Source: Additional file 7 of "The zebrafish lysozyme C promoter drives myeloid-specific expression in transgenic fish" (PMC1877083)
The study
The authors made transgenic zebrafish in which the promoter of the lysozyme C gene (lysC) drives EGFP or DsRED2, to follow lysC-expressing myeloid (innate immune) cells in living animals, and tested how the labelled cells behave during inflammation and infection.

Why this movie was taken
It is one of several single-cell tracking movies from a wounding assay. A small scalpel incision was made in the ventral fin of an anaesthetised 6 dpf lysC::DsRED2/fli1::EGFP larva, which was mounted in agarose and filmed by confocal microscopy at 29°C. Red: DsRED2, lysC-expressing cells. Green: EGFP, vasculature. The white polygon marks the injury boundaries; a blue line traces the path of one tracked cell. The first frame is a greyscale transmitted-light view; the last is fluorescence. Frames are Z-stack projections (sections no more than 4 µm apart), one per minute; the printed clock runs from 5 to 137 min, probably counted from wounding (not stated for this movie). Playback 7 frames/s. No scale bar is given.

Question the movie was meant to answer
How does an individual labelled cell move, relative to the vasculature and the injury, over about two hours after wounding?

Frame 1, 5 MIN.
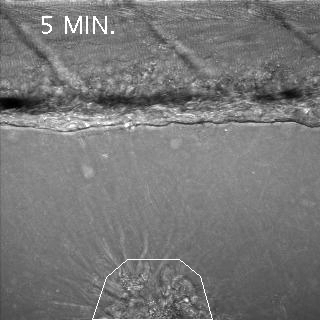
The wound sits in the larva's ventral fin fold, a thin double sheet of epidermis around a little matrix and mesenchyme, normally without blood vessels at this age. Leukocytes arriving from the body must therefore crawl to it through tissue. Above the fold lie striated myotomes divided by oblique septa. Beneath them, the granular band with rounded cells probably includes the caudal vein and caudal haematopoietic tissue, which at this age houses many myeloid cells; the dark patches along it are probably melanophores.

In other fin-wounding studies, damaged epithelium releases signals within minutes, including hydrogen peroxide and later chemokines, that draw in neutrophils and then macrophages. DsRED2 driven by lysC will mark myeloid cells, and fli1::EGFP the vessels, so the movie can test whether a labelled cell leaves the vascular region, how directly it travels, and whether it stays at the injury.

At 5 min the tissue is freshly injured. The epidermis inside the outline is crumpled and disordered, while fine lines radiate into otherwise smooth fin, probably folds pulled taut by contraction at the wound, though displaced actinotrichia could contribute. A few pale, rounded bodies lie in the fold, but transmitted light cannot identify them as leukocytes, so recruitment cannot yet be judged.

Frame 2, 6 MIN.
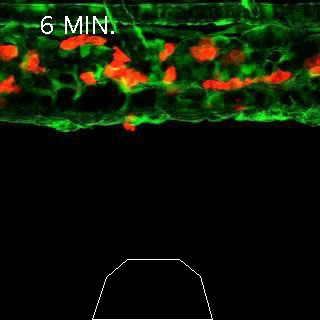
Six minutes in, the larva's lysC-expressing cells are still a reserve in the tail, and none has yet reached the wound. Fluorescence now replaces transmitted light, so this is a baseline rather than a change. About a dozen or more DsRED2 cells or clusters sit among fli1::EGFP vessels, supporting the earlier reading of this band as caudal haematopoietic tissue. The dark spaces bounded by endothelium below them are probably caudal vein lumen, although overlying melanophores may dim the signal there.

Some myeloid cells are rounded, others stretched along the vessel network, perhaps already crawling; a projection cannot show whether they lie inside or outside vessels. One small, lobed cell straddles the ventral vascular border, protruding toward the fin, where a refractile body lay at 5 min. It is well placed to leave early, but its direction is unknown.

The fin lacks EGFP vessels, as expected, and its pale bodies carry no visible DsRED2, so they are probably not lysC-expressing leukocytes.

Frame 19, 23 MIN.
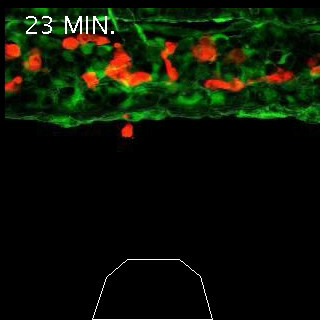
One lysC-expressing cell has left the vascular border and entered the avascular fin fold, the first step of recruitment from the tail's reserve. The lobed cell noted earlier extended toward the wound by 9 min. A DsRED2-positive part still spanned the EGFP border at 12 min but was gone by 15 min, probably a retracted rear, though a second cell cannot be excluded.

It then stalled as a compact cell just below the border until 23 min, still far from the injury. It may be repolarising or meeting resistance in the matrix; whether the wound is guiding it is not yet clear. A small DsRED2 spot newly visible at the same exit point could be another cell following.

Most other myeloid cells stay put while changing shape; two neighbours have become a continuous, elongated profile. The dark spaces have largely filled with EGFP signal, so my vein-lumen reading is less secure: melanophore pigment may have contracted, or the focal depth or lumen may have changed.

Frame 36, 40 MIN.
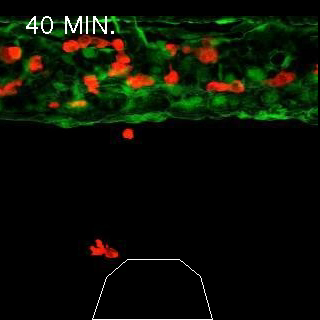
A second lysC-expressing cell, not the one that left the vascular border, is the first seen at the wound. By 31 min it had entered, elongated, from beyond the imaged part of the wound, so its origin is unknown; it may already have been in the fin or wound. By 34 min it had crossed to the body-facing side, where it lingered until 37 min. By 40 min it lay just outside the outline, branched and lobed as if probing several directions, though a second cell overlapping it is possible. Arrival therefore did not arrest it: it is probably patrolling on local cues rather than following one steady gradient.

The first cell has made no net progress. At 26 min it spanned back to the EGFP border, then withdrew and rounded up, so the spot I called a possible follower was probably its own trailing process.

Within the haematopoietic region, one elongated profile has drawn apart into two bodies, and DsRED2 profiles have newly appeared ventrally, by migration or entry into focus.

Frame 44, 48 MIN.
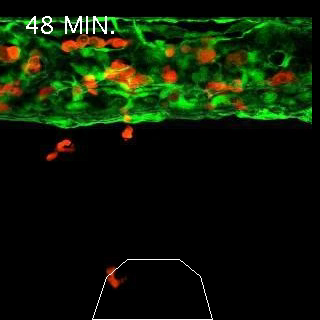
The lysC-expressing cell beside the wound has reversed and re-entered it, so its exit was a local excursion rather than departure. It was still branched at 41 min, but by 43 min had become one elongated body crossing the outline, which weakens the overlapping-cell idea. It then sent branches into the wound, and by 48 min most of its body had followed. Probably competing protrusions gave way to one dominant front, drawn by wound cues or adhesion to damaged matrix.

Another myeloid cell is now in the avascular fin, near the vascular border: only a small spot showed at 47 min, then a two-lobed body. Its origin and heading are unknown.

The first cell remains stalled. DsRED2 again marks its exit point, either a trailing process or a follower.

Reporter signal changed abruptly throughout the haematopoietic region at 48 min, probably from altered focus or acquisition, so new profiles there, and the first cell's dwindling and recovery, are not evidence of migration or volume change.

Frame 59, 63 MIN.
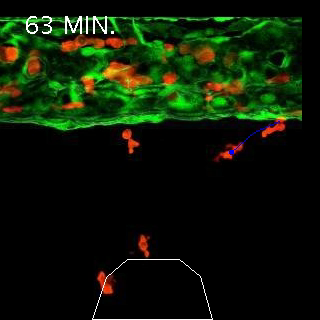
Recruitment is now under way: several lysC-expressing cells are leaving the vascular region, and one has crossed the avascular fin to the wound. That cell, newly seen near the border at 48 min, set off after 51 min, branched at 53 min, ran elongated with a forked front at 55 min and reached the wound edge by 58 min. Such a fast, directed run suggests a wound-derived attractant, though none is imaged here.

The earlier wound cell most likely crossed the body-facing edge outward at 54–55 min, lay branched in the fin at 56–57 min and was back at the edge by 58 min, so re-entry had not meant retention. The two nearly touched at 61 min, making an identity swap possible but unlikely.

Farther along the body, one cell crosses the vascular border at 55–57 min and loiters just outside. The tracked cell emerges at the same place from 59 min, overlaps it, and by 63 min has passed it and heads obliquely toward the injury. The body behind it is therefore probably the earlier emigrant rather than a follower, which suggests a shared permissive gap. Its different pace argues that a common exit does not set a common response.

The stalled cell now has a lobed extension toward the wound, or has a follower behind it.

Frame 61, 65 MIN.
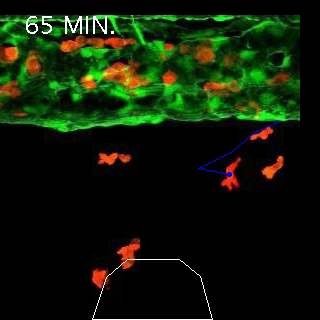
Myeloid recruitment widens, and the tracked cell appears to turn. By 64 min that lysC-expressing cell had sent a long, thin process ahead and advanced toward the wound; by 65 min it is assigned a place well back, with branches pointing toward the fin margin. Retraction and repolarisation could do this, probably with a new front winning over the old. The backward step is no longer than its forward step a minute earlier, so it lies within this cell's crawling speed.

The vascular region changed abruptly at the same step, with dark spaces reopening, but the vessels did not shift sideways and the early emigrant held its place just outside the border. A refocus is therefore likely, while a displaced specimen is not; an unseen time gap remains possible, so the reversal is probably real but not certain.

Another DsRED2 body has newly appeared deeper in the fin beyond the same exit, supporting a shared permissive gap. The long-stalled cell, or pair, has at last left the border, now stretched parallel to it.

At the wound, one cell dipped inside at 64 min, then straddled the edge, while the other stayed at the flank: both linger without settling inside.

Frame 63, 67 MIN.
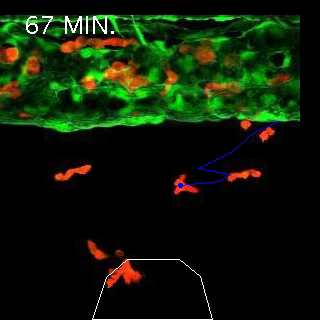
The tracked lysC-expressing cell has repolarised again, abandoning the branches it pointed at the fin margin. By 66 min it lies parallel to the vessels with a ruffled end facing its earlier heading; by 67 min it has run fast that way, broad front leading and tail trailing. It is nearer the wound, though its path is still mostly oblique. Such speed makes the 65 min reversal more plausible as real movement, without proving it.

The cell behind stretches to the spot it has just left, consistent with a shared path or cue. At the same exit, another DsRED2 body spans the EGFP border at 66 min and lies rounded just outside at 67 min, so emigration there continues. The once-stalled cell now crawls along the body axis, past the wound's flank, so not all movement is direct homing.

At the wound, a forked front has advanced inside while an elongated body lies just outside. Contact at 66 min obscures which cell is which, so the flank cell may have entered or withdrawn.

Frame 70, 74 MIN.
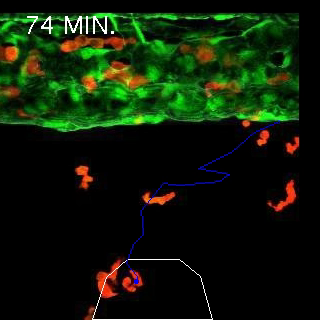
The tracked lysC-expressing cell completes its recruitment, entering the wound in one nearly direct run. It pauses at 68 min with several protrusions, then turns toward the injury, three-pronged at 69 min, and becomes compact by 71 min. It straddles the wound edge at 72 min and is inside at 73 min. The sharp turn suggests that the wound cue, probably a steeper gradient nearby, now outweighs the competing fronts. By 74 min it is curled within the wound, so it may be turning to probe damaged tissue.

The follower crawls close to the same route, strengthening the case for a shared path or cue, while two rounded bodies wait at their exit. More DsRED2 cells enter the imaged fin from farther along the body. The once-stalled cell goes back and forth along the body axis without getting closer.

At the wound, three DsRED2 profiles separate at 68 min, so the forked front I described was probably overlapping cells. Their shifting contacts prevent confident identification.

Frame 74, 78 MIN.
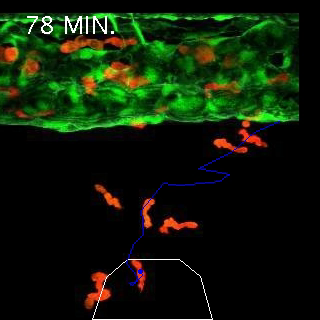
Recruitment becomes convergent: lysC-expressing cells from separate exits now head for the wound together. The long-stalled cell sends a thin process toward it at 77 min and by 78 min has stretched and moved along that line, so it was not permanently unresponsive. The follower bends where the tracked cell turned, lengthening woundward, while a cell from farther along the body runs in fast behind a forked front by a different route. A shared track may help the follower, but a wound-derived attractant spreading through the fin better explains this convergence.

The tracked cell reaches deeper and overlaps its neighbours at 75–76 min, then separates and doubles back, elongated, toward the body-facing edge. It is probably patrolling inside the wound, while the others remain at the flank.

Of the two rounded bodies at the exit, one now crawls, mingling with a newcomer; the other stays small and round, perhaps quiescent or a fragment. DsRED2 bulges through the vascular border where the once-stalled cell emerged, probably another emigrant.

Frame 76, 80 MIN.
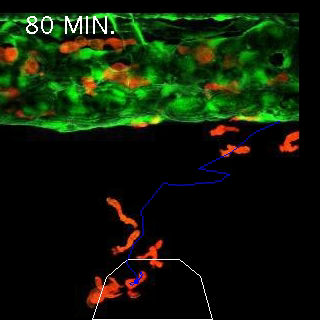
Convergence becomes arrival: the lysC-expressing cell that ran in from farther along the body reaches the wound. It swings its long axis toward the injury by 79 min, and by 80 min it straddles the edge with one branch inside and another along it. Fast turning and then splitting suggests actin-driven fronts steered by a wound cue until competing signals at the edge divide them. The follower curves toward the flank behind a forked front, while the once-stalled cell, stretched long, closes in behind it.

The tracked cell contracts at 79 min, then curls and shifts deeper, reversing its drift toward the edge. This supports local patrol within the wound. The flank group spreads pointed processes inward, almost meeting it, and an arc of DsRED2 beside it could belong to either.

Recruitment continues: another myeloid cell enters the imaged fin. The small round body is no longer separate by 79 min, so calling it quiescent or a fragment is less secure; it may have joined or been hidden by a neighbour.

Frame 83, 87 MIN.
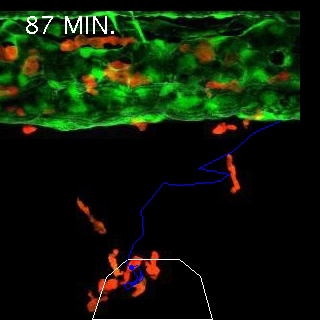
Arrival at the wound and departure from it now overlap, so recruitment is not one-way. The follower and the once-stalled lysC-expressing cell reach the wound edge almost head to tail by 82–83 min. One, probably the dimmer once-stalled cell, lingers at the corner, then stretches back out at 86 min and by 87 min lies well clear in the fin. Overlap leaves its identity open, but the exit suggests that local cues or loss of attractant sensitivity can reverse a cell soon after arrival; it could still return.

The tracked cell instead keeps circling inside: it joins the flank group, dips deeper at 83 min, then doubles back to the body-facing edge by 87 min. That strengthens local patrol over settling.

The cell from farther along the body now lies mostly inside. Near the shared exit, another cell pauses, repolarises at 86 min and runs toward the fin margin, while a newcomer crawls out of the imaged area. By 85 min, DsRED2 marks a rounded body at a new site beneath the vessels, probably a fresh emigrant.

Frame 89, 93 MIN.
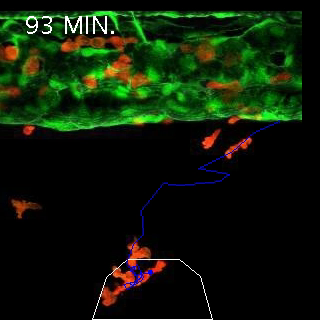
Cells at the wound are trafficking both ways rather than simply accumulating, while the tracked cell remains inside. That lysC-expressing cell pivots near the body-facing edge until 91 min, shifts deeper at 92 min, and by 93 min is marked on a long DsRED2 profile crossing this part of the wound, though overlap could lengthen it. This supports retention by local cues while it keeps moving.

The dim cell that left turns back by 89 min, so its exit was not lasting departure. Similar dim cells then appear along the edge and outside the flank, but crowding obscures which is which. A branched cell lies far into the fin by 93 min: either the flank cell leaving or a newcomer. The simultaneous change in the vascular region suggests another refocus or time gap, making its speed unreliable.

Near the shared exit, the cell heading marginward shortens, forks, then repolarises and returns toward the vessels, while its neighbour stretches obliquely into the fin. Guidance there is evidently weak or competing.

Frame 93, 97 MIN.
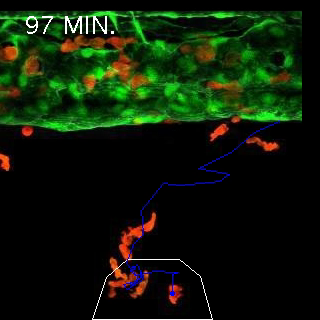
The tracked lysC-expressing cell switches from local circling to exploring new wound territory. By 94 min its forked front points across the wound. By 95 min it has separated from its neighbours and run parallel to the body-facing edge, then it curls, pauses at 96 min and turns sharply deeper by 97 min. The long profile at 93 min was therefore probably overlapping cells. Run, pause and re-aim suggest a search among patchy cues such as debris, still confined to the wound.

Others leave: from the edge cluster, a V-shaped cell emerges at 95 min and elongates away from the wound along much of the tracked cell's inbound route. By 97 min a second body trails behind it, nearly touching, so outward traffic may share that path. The branched cell far in the fin exits the imaged area by 96 min, which favours departure over arrival; the cell reappearing there nearer the vessels could be it or another.

Near the shared exit, one cell draws back toward the vessels and its neighbour turns away from the wound, so guidance there remains weak.

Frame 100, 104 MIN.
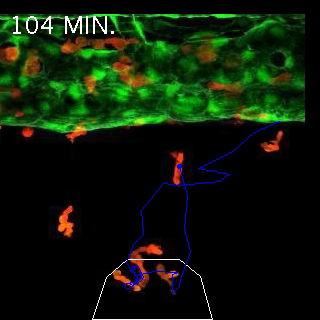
The tracked lysC-expressing cell reverses its recruitment: after about half an hour in the wound it leaves and heads back toward the vessels. It stays compact and ruffled until 99 min, crosses a different part of the edge around 101 min behind a branched front, then runs elongated through the fin, well over halfway back by 104 min. Its straight, front-led run shows active crawling rather than passive drift. In other zebrafish wounds, departing neutrophil populations fit random dispersal better than repulsion (PMC3413999), and chemokine receptors that stay on the surface support such exploratory exit (PMC6856356). One straight run cannot tell guidance from persistence.

A second departing cell goes further, reaching the EGFP border by 104 min, though overlap cannot show re-entry into a vessel. The V-shaped cell and its trailing neighbour touched at 97 min, so which one left is uncertain. The authors' separate track in this same recording follows the trailing one outward, making the V-shaped cell the one back inside by 99 min.

The wound still attracts or retains others: a dim cell sends a thin arched process at 102 min, then occupies territory near the tracked cell's former position, while another re-enters the imaged fin and advances woundward. Near the shared exit, one body draws back against the vessels, and the early emigrant, having turned back short of the wound, parks in a bent shape from 102 min.

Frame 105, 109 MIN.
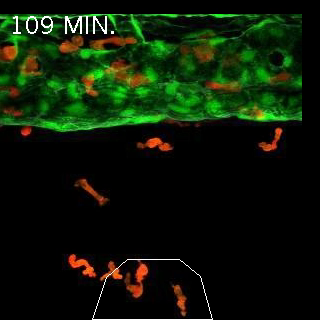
The tracked lysC-expressing cell completes its return: elongated, it touches the EGFP border at 105 min, and by 106 min only a small DsRED2 part remains outside. It has probably squeezed into the vascular region, but the projection cannot show whether it entered a vessel, and the track ends there.

Return need not be final. The cell that reached the border at 104 min crawls along it at 105–106 min. At 107 min a cell emerges from where that one lay, about a cell length from the tracked cell's contact point, then curls and lies parallel to the vessels by 109 min. It is therefore probably the earlier returnee, as the authors' separate track of it assumes, and not the tracked cell, though both were partly hidden by EGFP signal.

Recruitment persists alongside. The woundward cell closes on the flank, while a dim newcomer runs into the fin from 107 min, elongated with flared ends. Within the wound, the arched process withdraws by 106 min and another dim cell stretches deeper. The wound evidently still offers cues, so the tracked cell's departure more likely reflects its own changed responsiveness, or local differences, than a global shutdown of attraction.

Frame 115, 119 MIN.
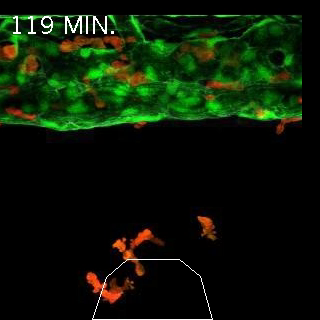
Departure from the wound proves reversible: the lysC-expressing cell lying beside the vessels at 109 min runs back through the fin. It heads obliquely past the wound's shoulder until 114 min, turns by 116 min, and by 119 min has reached the cluster at the body-facing edge, without clearly entering. It is probably the cell that left the wound before the tracked cell, as the authors' separate track of it shows, so that cell may have regained responsiveness. A hidden swap at the vascular border cannot be excluded.

Near the shared exit, the early emigrant shows the opposite: parked almost motionless in its bent shape until 117 min, it stretches toward the vessels at 118 min and touches the EGFP border by 119 min, never having reached the wound. Sharing an exit and a fin with recruited cells was evidently not enough to bring it in.

Meanwhile, the dim cell deep inside stretches bodyward at 112 min, is outside by 114 min and retreats farther by 116 min. It then stalls with several branches and drifts back woundward by 119 min, suggesting competing fronts.

The dim newcomer reaches the edge at 111 min and straddles it at 112 min; the flank cell also pushes in. Shuttling among patchy cues fits better than separate recruitment and resolution phases. The round border body is gone by 119 min, perhaps back in the vascular region.

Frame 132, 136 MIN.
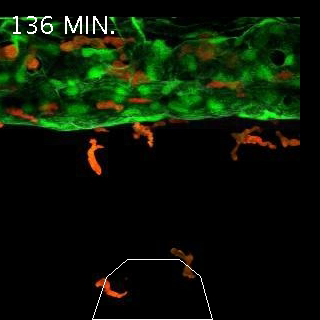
The wound's lysC-expressing population is now in net exodus: one after another, cells crawl back through the avascular fin, leaving two DsRED2 bodies at the injury by 136 min. One is more than halfway to the vessels by 122 min, three are strung across the fin at 125 min, and others leave from the opposite shoulder by 127 min and the near corner by 130 min. Elongated bodies with branched ends often facing the vessels show active crawling. Waning cues, desensitisation or persistent exploratory motion could all produce it; in other larvae, ventral fin wounds also peak early, at 1–2 h, before neutrophils disperse (PMC6856356).

The cell leaving by the opposite shoulder is probably the returnee on its second visit: it only dips across the body-facing edge at 125 min, slides along it, then runs back from 129 min to lie near the vessels by 135 min. Re-recruitment was therefore brief. The early emigrant slips along the EGFP border and is lost at the edge of the imaged vessels by 122 min.

No clear new run to the wound accompanies this, so my preference for shuttling over a separate departure phase is weakened. The exits are staggered and fan out, suggesting individual decisions rather than one shared return track.

Several cells gather just outside the EGFP border; at least one is no longer separate by 130 min, perhaps having re-entered. The flank cell still straddles the wound edge, while a dim one crosses the opposite shoulder, so retention differs between cells.

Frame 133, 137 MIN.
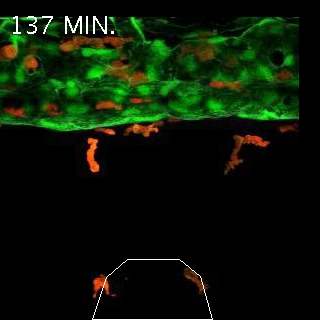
In the last minute the two lysC-expressing cells left at the wound swap roles, so retention there is still being decided cell by cell. The flank cell pulls its long process out of the wound and becomes compact, mostly outside the edge, with thin strands behind that are probably retracting rear attachments. The dim cell withdraws its outward arm and slips back inside along the edge, with a ruffled end deeper along the boundary. Its crossing at 136 min was therefore not a departure, and the exodus is incomplete.

The probable twice-recruited cell reaches the EGFP border at the edge of the imaged vessels, only a small part still showing, so its second return looks complete although entry into a vessel is not resolved. Nearer the first exit, one cell flattens along the border and another draws up to it. A dim branched cell instead extends a frilled front back into the fin, so some returnees remain responsive or exploratory.

Over two hours, these cells left the vascular region, searched the wound and often crawled back, individually and reversibly. Wound cues, probably waning, seem to bias this movement without trapping cells.

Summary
Zebrafish lysC-expressing myeloid cells are held in and around the tail's vessels, and after fin wounding they crawl through avascular fin to the injury. At 6 min the imaged fin held none wholly beyond the vascular border. One cell left the border by about 15 min and stalled. The first seen at the wound (30–31 min) came from outside the imaged area, and another crossed the fin at 51–58 min. Recruitment then broadened, and by 78–83 min cells from separate exits converged on the wound, which suggests a spreading attractant, though none was imaged.

Inside, cells ran, paused and re-aimed rather than settling. Apart from short excursions earlier, departures overlapped arrivals from about 87 min. Some were reversed: a cell that reached the vessels at 104 min probably came back to the wound edge by 119 min and left again from about 126 min. From about 120 min most cells crawled back toward the vessels, leaving two at the injury by 136–137 min. In other larvae, ventral fin wounds also peak at 1–2 h before neutrophils disperse (PMC6856356). Waning cues, desensitisation, lost retention or undirected exploration could explain the exodus; the movie cannot separate them.

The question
Partly answered; the overall route is clear. The tracked cell emerged at the vascular border at 59–61 min, passed an earlier emigrant, moved obliquely with a probable reversal at 65 min, then turned sharply and entered the wound at 73 min. It circled near the body-facing edge (78 min), explored new wound territory at 95–97 min and left around 101 min. It then ran almost straight back by a different route (104 min), touching the border at 105 min and largely disappearing into the vascular region at 106 min.

Two other cells that the authors tracked in this same recording behave differently. One leaves the wound, reaches the vessels and probably revisits the wound edge before returning again. The other emerges first at the tracked cell's exit (55 min), turns back short of the wound, parks from 102 to 117 min and regains the border by 119 min. One path therefore does not stand for all.

Still unsettled are whether the tracked cell entered a vessel, its identity during overlaps, its true speed (no scale bar, possible time gaps), and how typical these cells are, all from one larva.

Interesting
First, several cells emerge from the same stretch of border, and a later one takes much of the tracked cell's inbound route, while the earliest never reaches the wound. This could mean a permissive gap or a track through matrix, with responsiveness set separately. Moderately sure of the pattern, unsure of the cause. Map exits in many larvae with matrix and endothelial-junction markers, and ablate leader cells.

Second, cells with dimmer DsRED2, some branched and frilled, are prominent late (137 min). They could be macrophages, or neutrophils with less reporter, bleached, or lying deeper. Low confidence. Combine the reporter with neutrophil- and macrophage-specific lines.

Third, the tracked cell leaves while others still approach, and another probably returns to the wound. Responsiveness may therefore be set cell by cell and be recoverable. In other zebrafish wounds, Cxcr1 is internalised while Cxcr2 stays at the surface and supports dispersal (PMC6856356), and departing neutrophils fit random dispersal better than repulsion (PMC3413999). Confident about asynchronous departure, fairly confident about the revisit, since identity rests on a brief passage along the border. Photoconvert cells at the wound, follow them in 3D, image chemokine-receptor trafficking, and re-wound the fin to test whether returnees respond.

